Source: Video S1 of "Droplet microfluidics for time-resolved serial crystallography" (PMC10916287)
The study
The authors make protein microcrystals in batch and in small microfluidic droplets, compare their size and uniformity, and test droplets for mixing crystals with small molecules. Such crystals are meant for serial X-ray crystallography, which needs large numbers of small, uniform crystals.

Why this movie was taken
It documents the batch method used as the benchmark for the droplet work. No living cells are filmed. The sample is purified chicken egg white lysozyme: one part protein solution (20 mg/ml, pH 4.6) to four parts mother liquor (PEG 6000, NaCl, sodium acetate, pH 3.0). The protocol is to vortex for 5 s and leave at room temperature for 1 h; the delay between mixing and the first frame is not stated. Single greyscale panel, with no fluorescent marker or dye mentioned. The printed clock (min:sec) runs from 00:00 to 16:35 over 200 frames, so about 5 s per frame. Scale bar 100 µm.

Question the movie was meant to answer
How do the number, size and shape of any crystals in the batch mixture change over time?

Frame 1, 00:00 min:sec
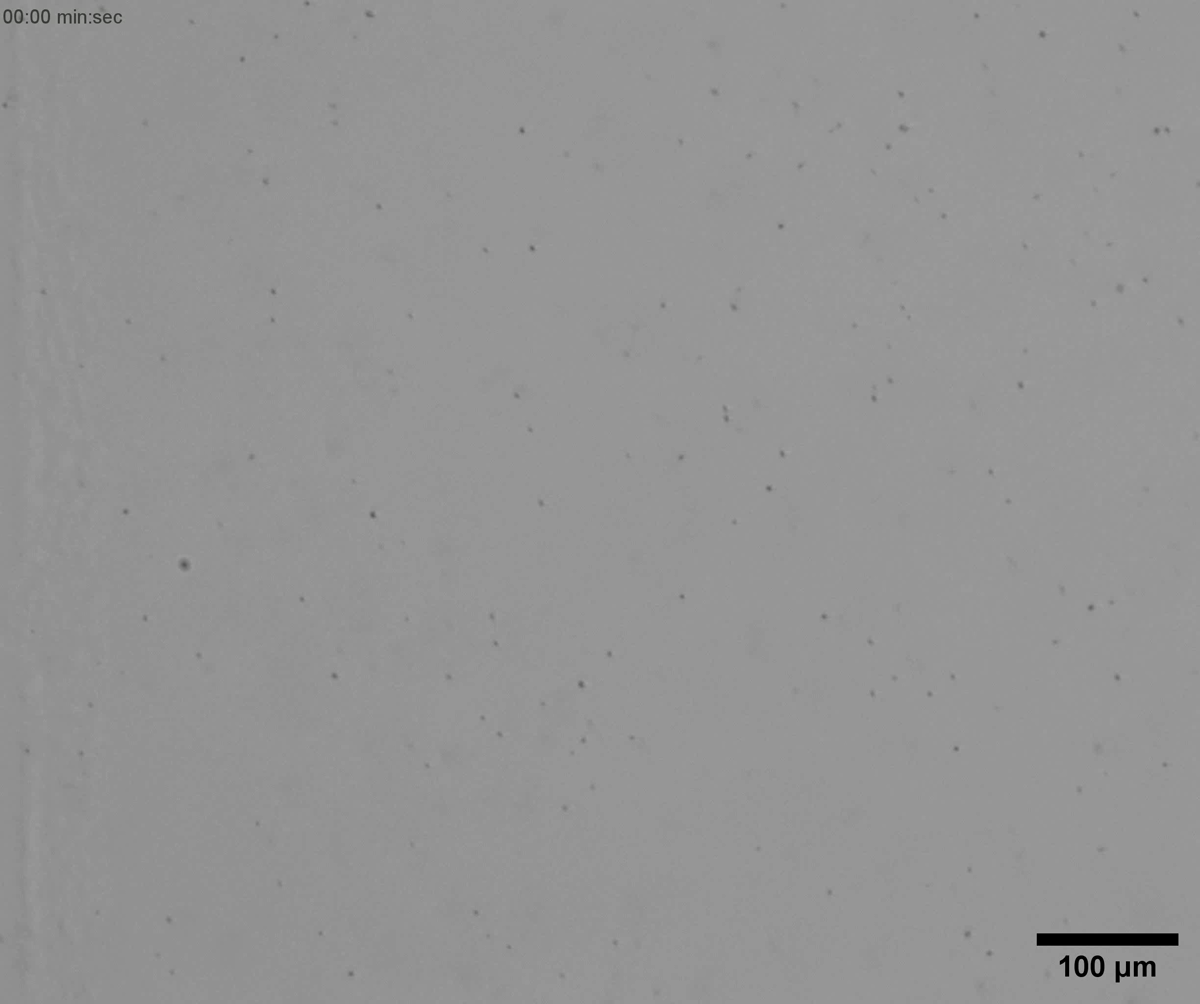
The sample is a supersaturated solution of hen egg white lysozyme, a small, compact enzyme carrying a strong positive charge at this acidic pH. Mixing dilutes the protein to about 4 mg/ml, but it also adds salt and PEG. From other work, chloride binds and screens the positive charges so that molecules can approach, while PEG takes up volume and crowds them together. Molecules then leave solution in two steps: they cross an energy barrier to form an ordered nucleus, then add to its faces through weak, specific contacts. Both steps draw on the same dissolved protein, so early, abundant nucleation should give many small crystals, and sparse nucleation fewer, larger ones. The movie tests how that balance plays out in an unpartitioned batch.

At the clock's zero, most of the protein is probably still dissolved, since the liquid between particles is clear and nearly featureless. About a hundred scattered specks, mostly a few micrometres across or less, stand out by refracting or scattering light; the fainter ones probably lie out of focus. None shows resolvable facets. They may be young crystals nucleated during the unstated delay after mixing, but protein aggregates or dust would look similar. Sustained growth into faceted shapes would identify them as crystals.

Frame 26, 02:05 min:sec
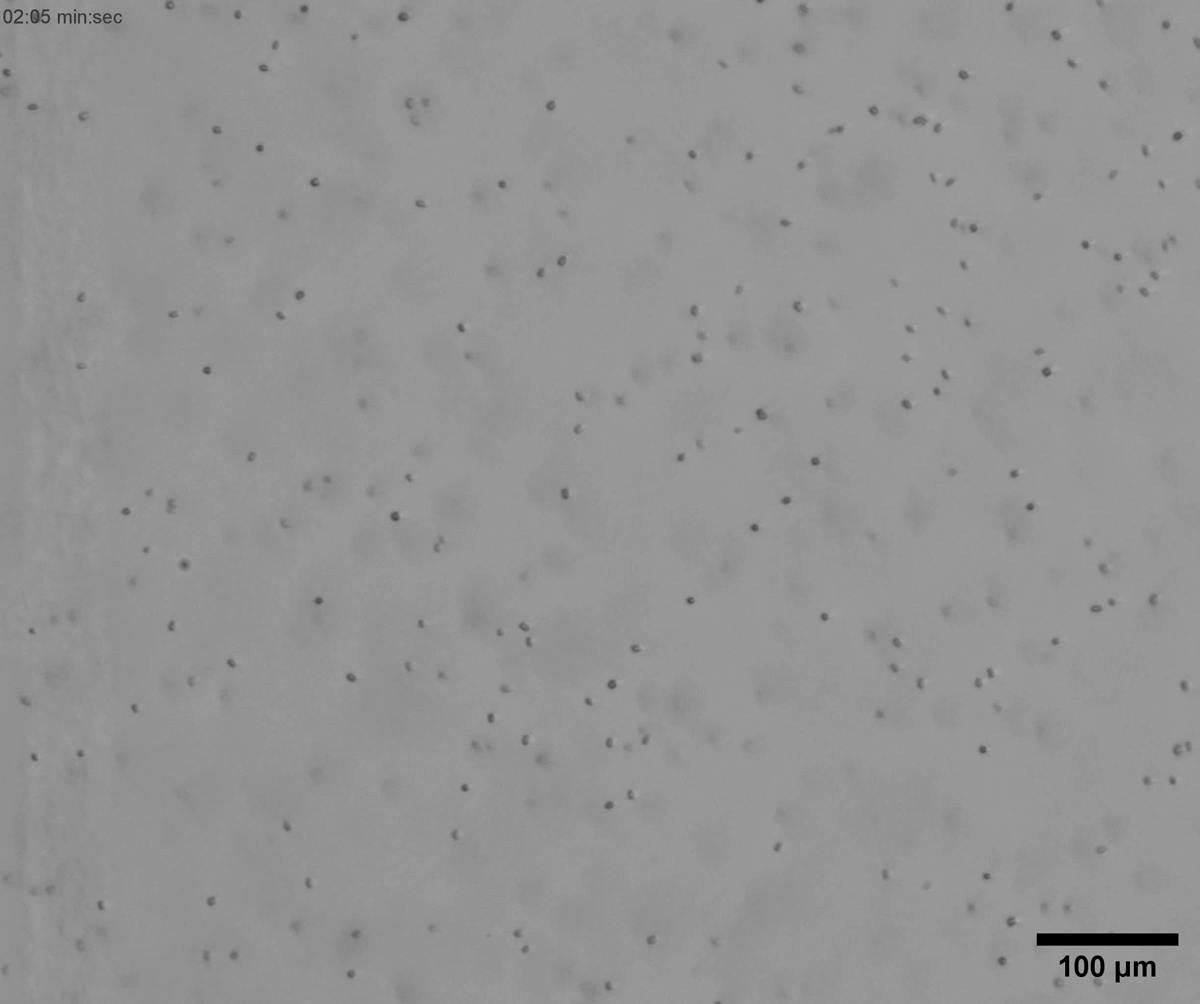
Lysozyme is now moving out of solution onto many particles at once, which makes most of them very probably young crystals rather than inert debris. Specks that can be followed, including ones drifting slowly with the liquid, darken and widen gradually to roughly 5–8 µm, and some start to look angular or slightly elongated, though no facets are resolved. Their similar sizes suggest that many nucleated within a short window, probably before or around the clock's zero. The largest speck at the start stays in place without growing, so it is probably dust or an aggregate.

More particles are visible, and soft shadows now fill the once clear background, showing objects at other depths. Fresh nucleation may contribute, but earlier nuclei growing past the detection limit or crystals settling into focus would also raise the count. The smooth growth suggests the solution is still supersaturated.

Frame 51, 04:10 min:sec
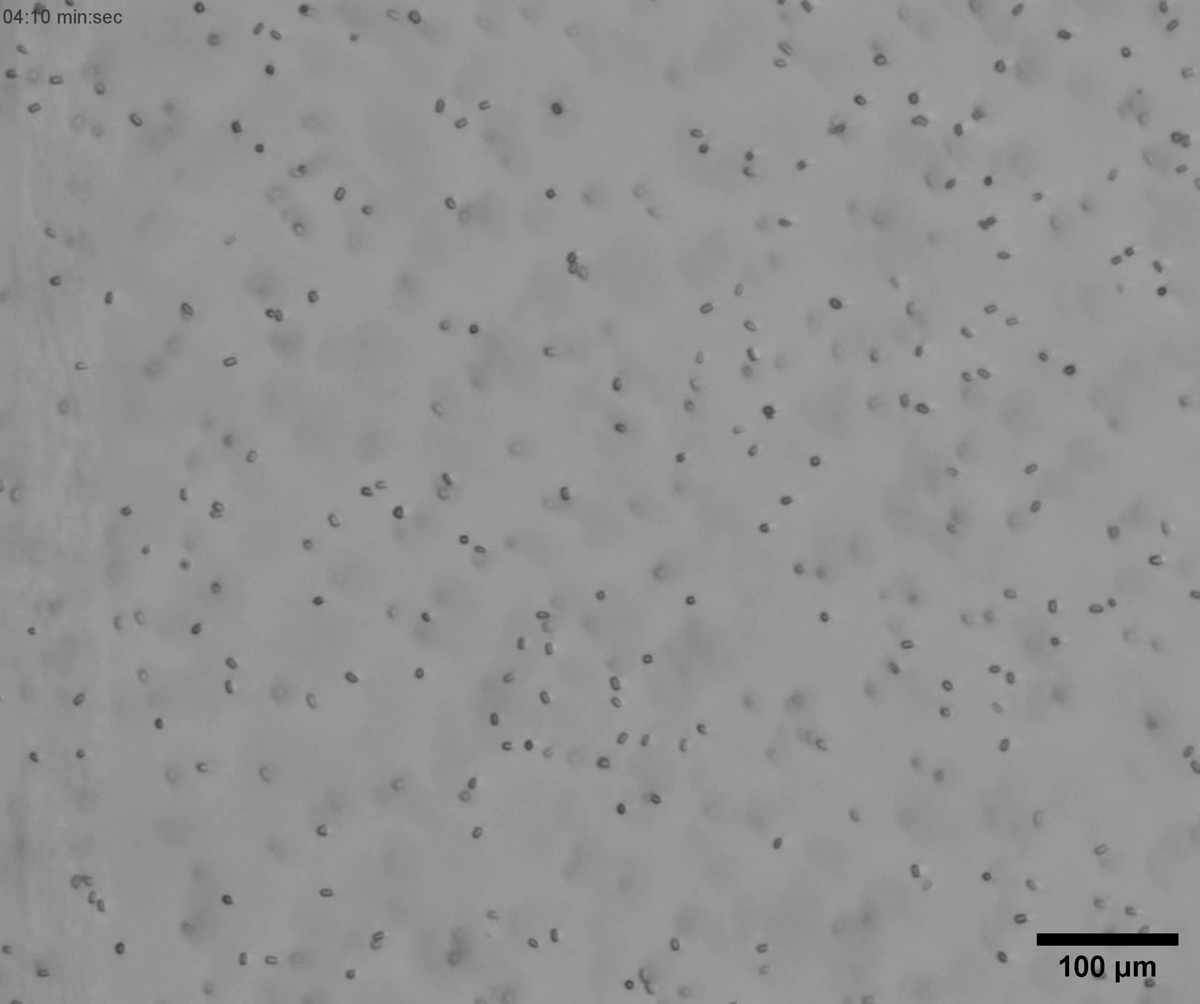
Lysozyme keeps adding to the existing particles, and their habit now identifies most as crystals: many have become short blocks or rods about 7–11 µm long, with a dark rim around a clearer centre. Elongation means that molecules attach faster to the end faces than to the side faces. In other work, lysozyme from NaCl at acidic pH usually forms tetragonal crystals, but the lattice cannot be read here.

More crystals are in focus, yet newcomers arrive about as large as their neighbours, and blurred ones lie throughout the surrounding depth. Settling, as growth makes the crystals heavier, therefore probably explains much of the rise, with little sign of a fresh wave of nucleation. Crystals that can be followed drift slowly while enlarging. Nearly all the specks that stay fixed enlarge too, elongated ones by roughly 2 µm (about 1 µm per minute), so they are crystals already resting on the floor. Only two fixed spots do not grow, including the large one present from the start, and these are probably dust. Continued growth implies that supersaturation is not yet exhausted.

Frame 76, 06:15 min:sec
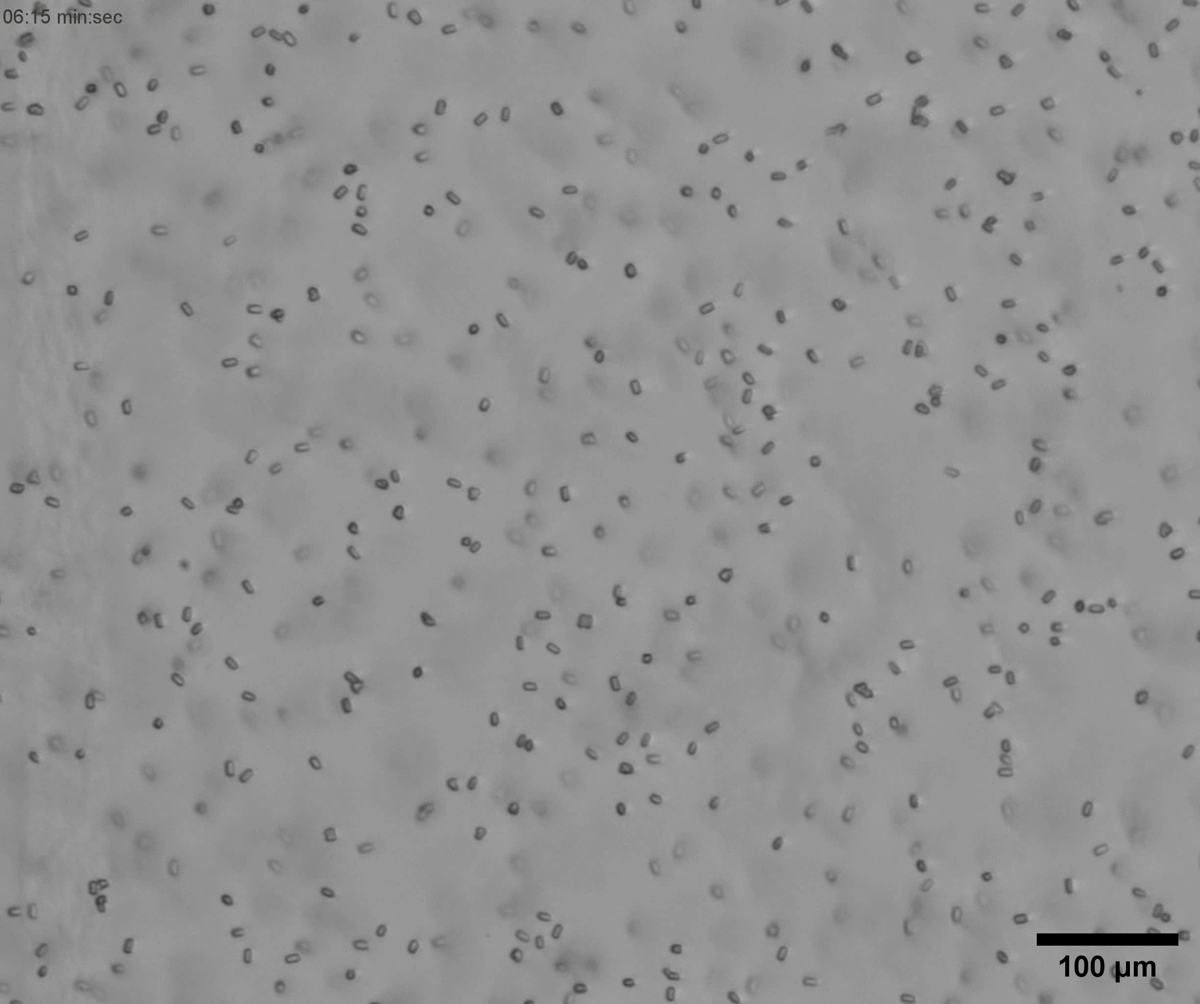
Sedimentation now shapes this population more than nucleation does. The in-focus count rises by roughly 40%, yet newcomers first appear as blurs, then sharpen into rods already about as large as their neighbours. A loose group, for example, drifts in and comes to rest as several separate crystals. Almost no tiny new specks appear and enlarge, so the protein left in solution is probably too dilute to nucleate often, although it can still feed existing faces.

Many well-formed rods hold the same position and orientation throughout, probably resting on the chamber floor. These settled rods still lengthen, by about 1–1.5 µm in the interval, which is roughly 0.5–0.7 µm per minute against about 1 µm per minute before. Most crystals now measure about 8–13 µm. Slower growth fits falling supersaturation, though local depletion around settled crystals could contribute. The narrow size range still supports shared early nucleation. A few crystals touch or overlap, but contact during settling cannot be told from intergrowth.

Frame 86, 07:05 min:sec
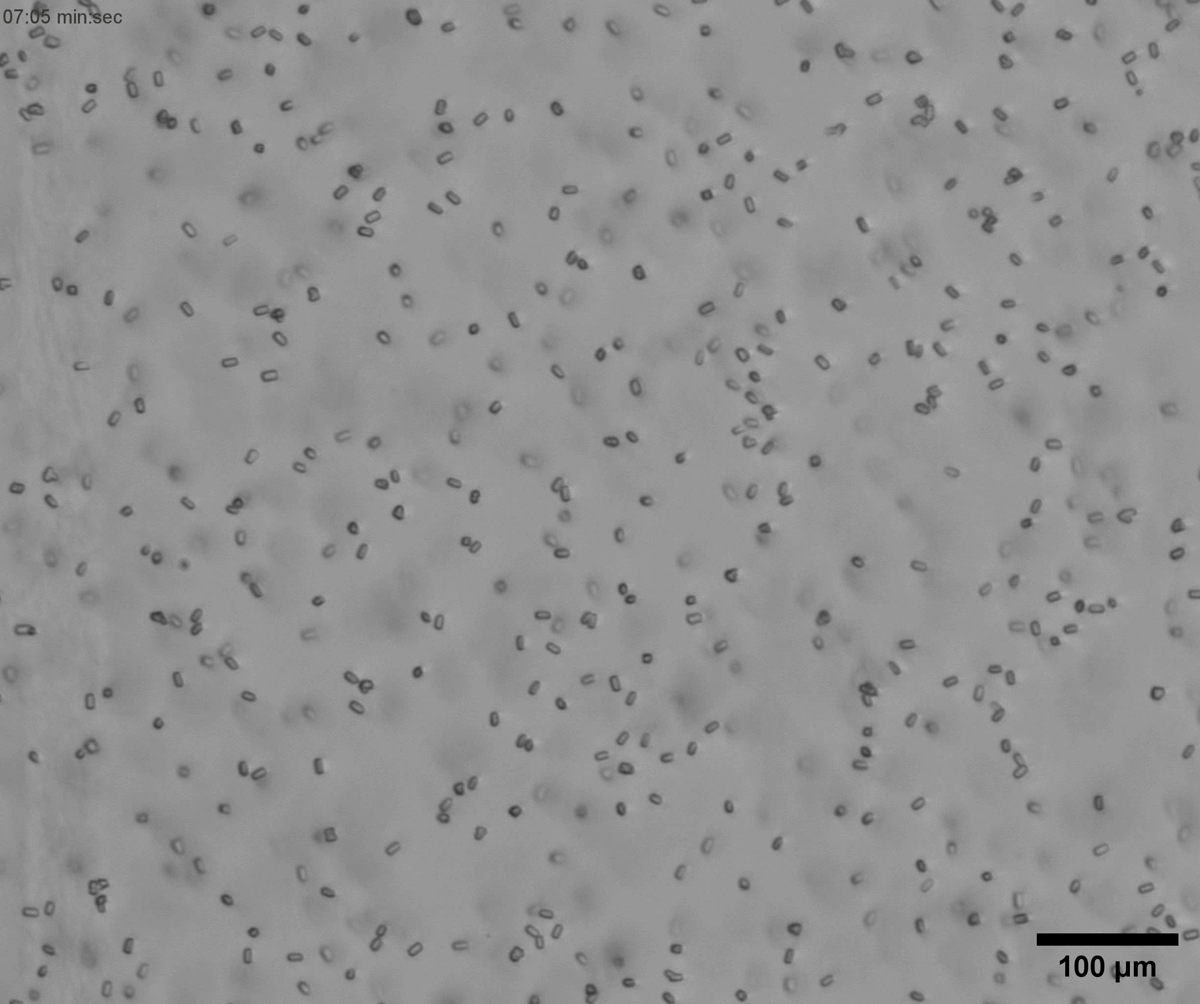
Settling and slow liquid flow continue to rearrange the crystals while lysozyme still adds to them: rods fixed to the floor lengthen by about 0.3 µm on average in these 50 seconds. That is too little to see on one rod, but it shows the solution is still supersaturated. Two populations stand out: many rods keep both position and orientation, probably stuck to the floor, whereas others shift roughly 6–20 µm in a common direction. Because many of the movers stay sharp, they probably skim just above the floor without adhering. One turns from nearly upright to lying crosswise as it drifts. Such turning supports the idea that some small, rounded outlines are rods seen near end-on.

More crystals have sharpened out of blurs at about full size, and lateral drift also brings in neighbours. Spaces that were open gain no clear crop of tiny specks, so fresh nucleation remains undetectable. A close-set row of three loosens as one moves off and two stay together, showing that the departing crystal was not intergrown with them. Most rods are now about 10–13 µm long.

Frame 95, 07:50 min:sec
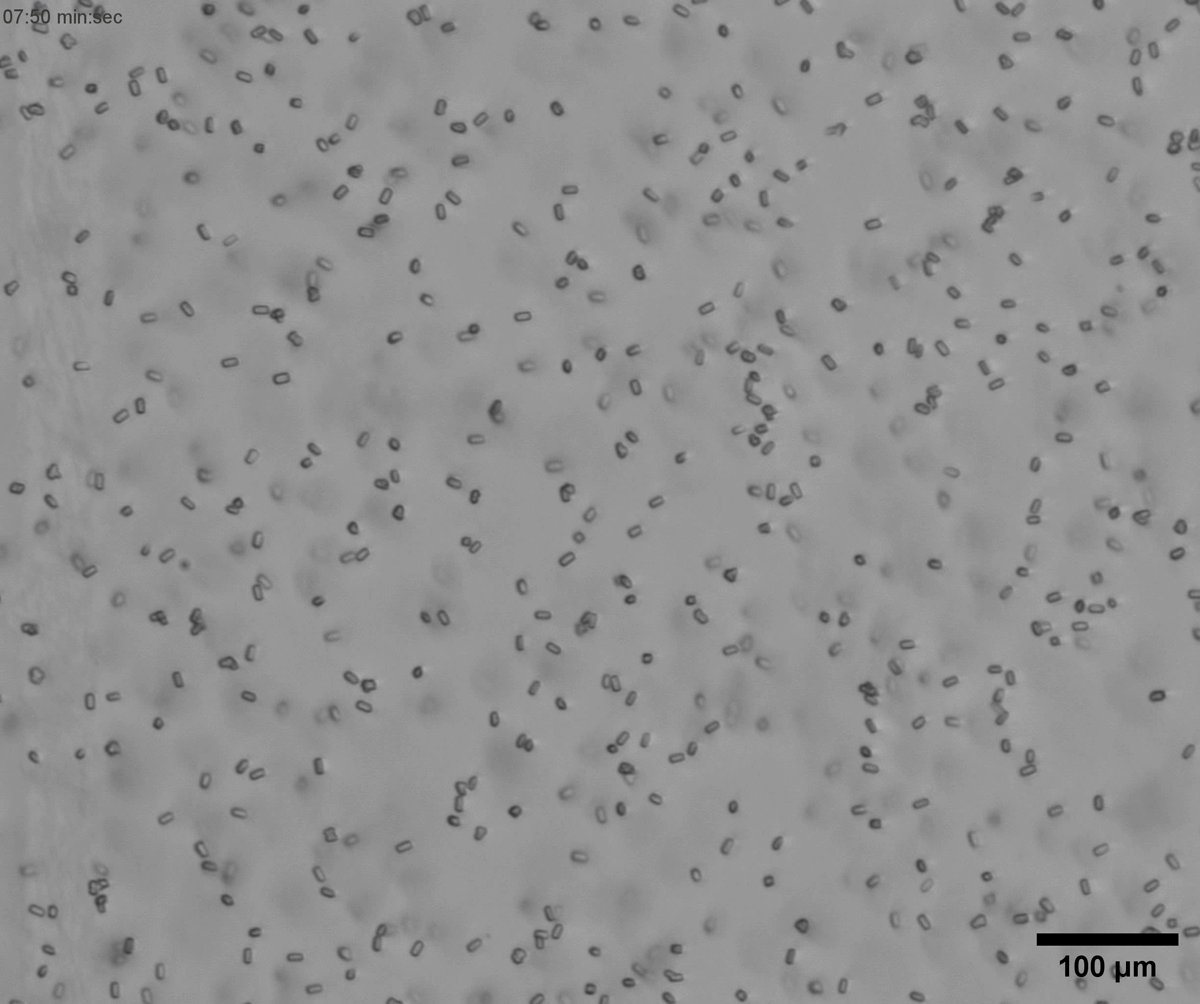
The crystals already formed are still being rearranged, and some drifting ones are now being caught by stationary neighbours. Many rods keep both position and orientation, while others move roughly 8–17 µm in the same direction as before. One drifting crystal reaches a close pair of fixed rods and stays there as a compact cluster; elsewhere, two loose crystals move up against a third to form a short chain. Fixed crystals thus act as obstacles, so these clusters arise by transport rather than by crystals growing out of one another. Whether lysozyme will later bond across the contacts cannot be judged.

Several nearly round outlines become rods while drifting, as expected if upright crystals tip to lie along the floor, so this apparent lengthening is mostly rotation. True growth is much slower: fixed rods, which do not turn, gain about 0.3 µm on average over 45 seconds, so dissolved protein is still being deposited. Other crystals still sharpen out of blurs at near full size, with no new crop of tiny specks to suggest fresh nucleation.

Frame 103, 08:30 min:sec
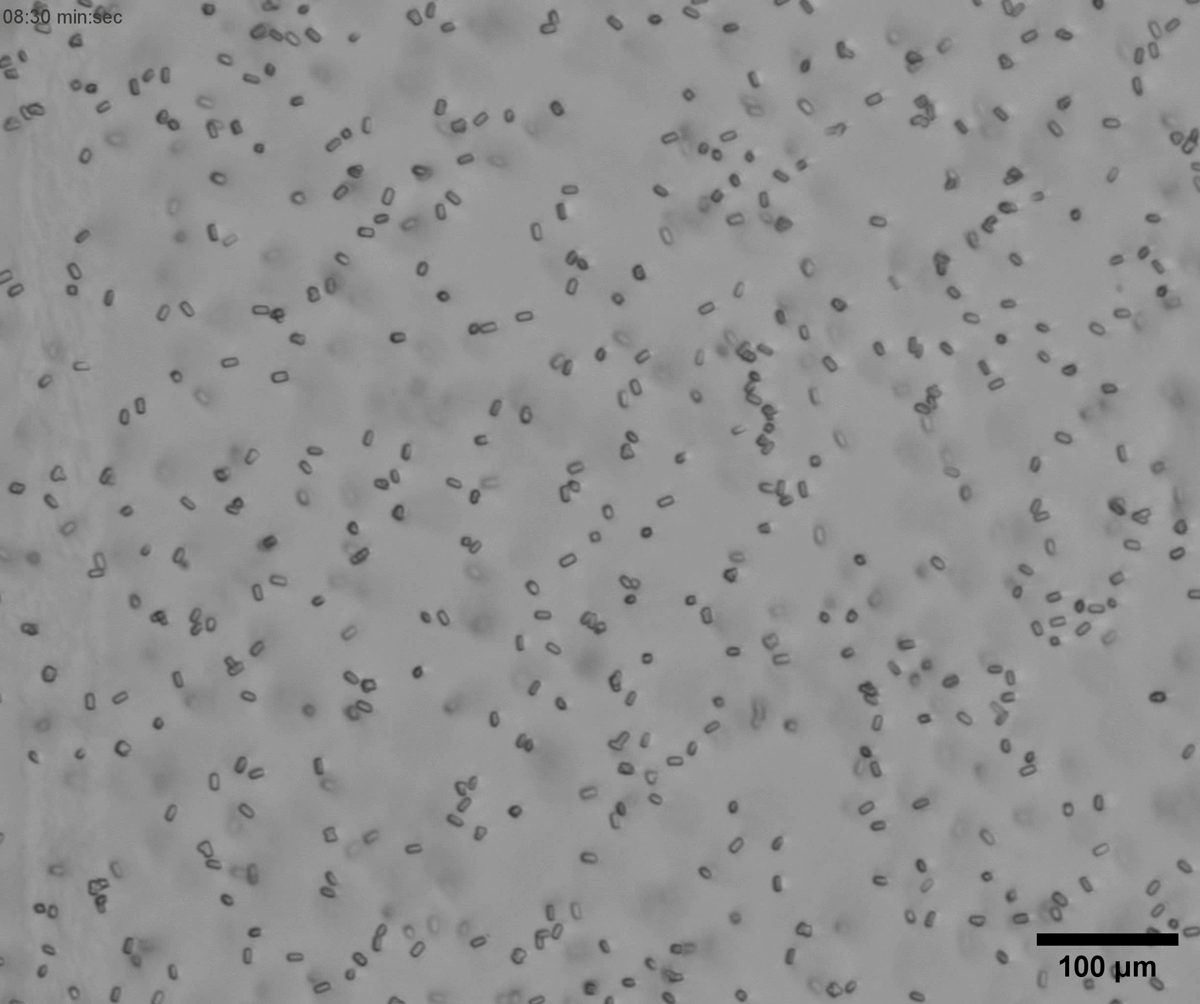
Crystals keep settling and drifting, but contacts between them now prove partly reversible. A compact trio opens as one rod slides clear of two that stay put, and a dark, overlapping clump separates into two distinct crystals. Elsewhere, a drifting rod reaches a stationary, compact crystal, overlaps it and emerges on the far side. That rod probably passed over its neighbour, so some movers travel at least a crystal's thickness above the floor. My earlier view of fixed crystals as obstacles therefore holds only for low-riding movers, and clustering need not mean bonding or intergrowth.

Many rods remain fixed while others move about 5–12 µm in the same common direction, and more blurs sharpen at near full size. Lysozyme deposition continues but is slowing: fixed rods gain about 0.2 µm in length over 40 seconds, detectable only as an average over many rods. No crop of tiny specks appears, so delivery of existing crystals still best explains the changing count.

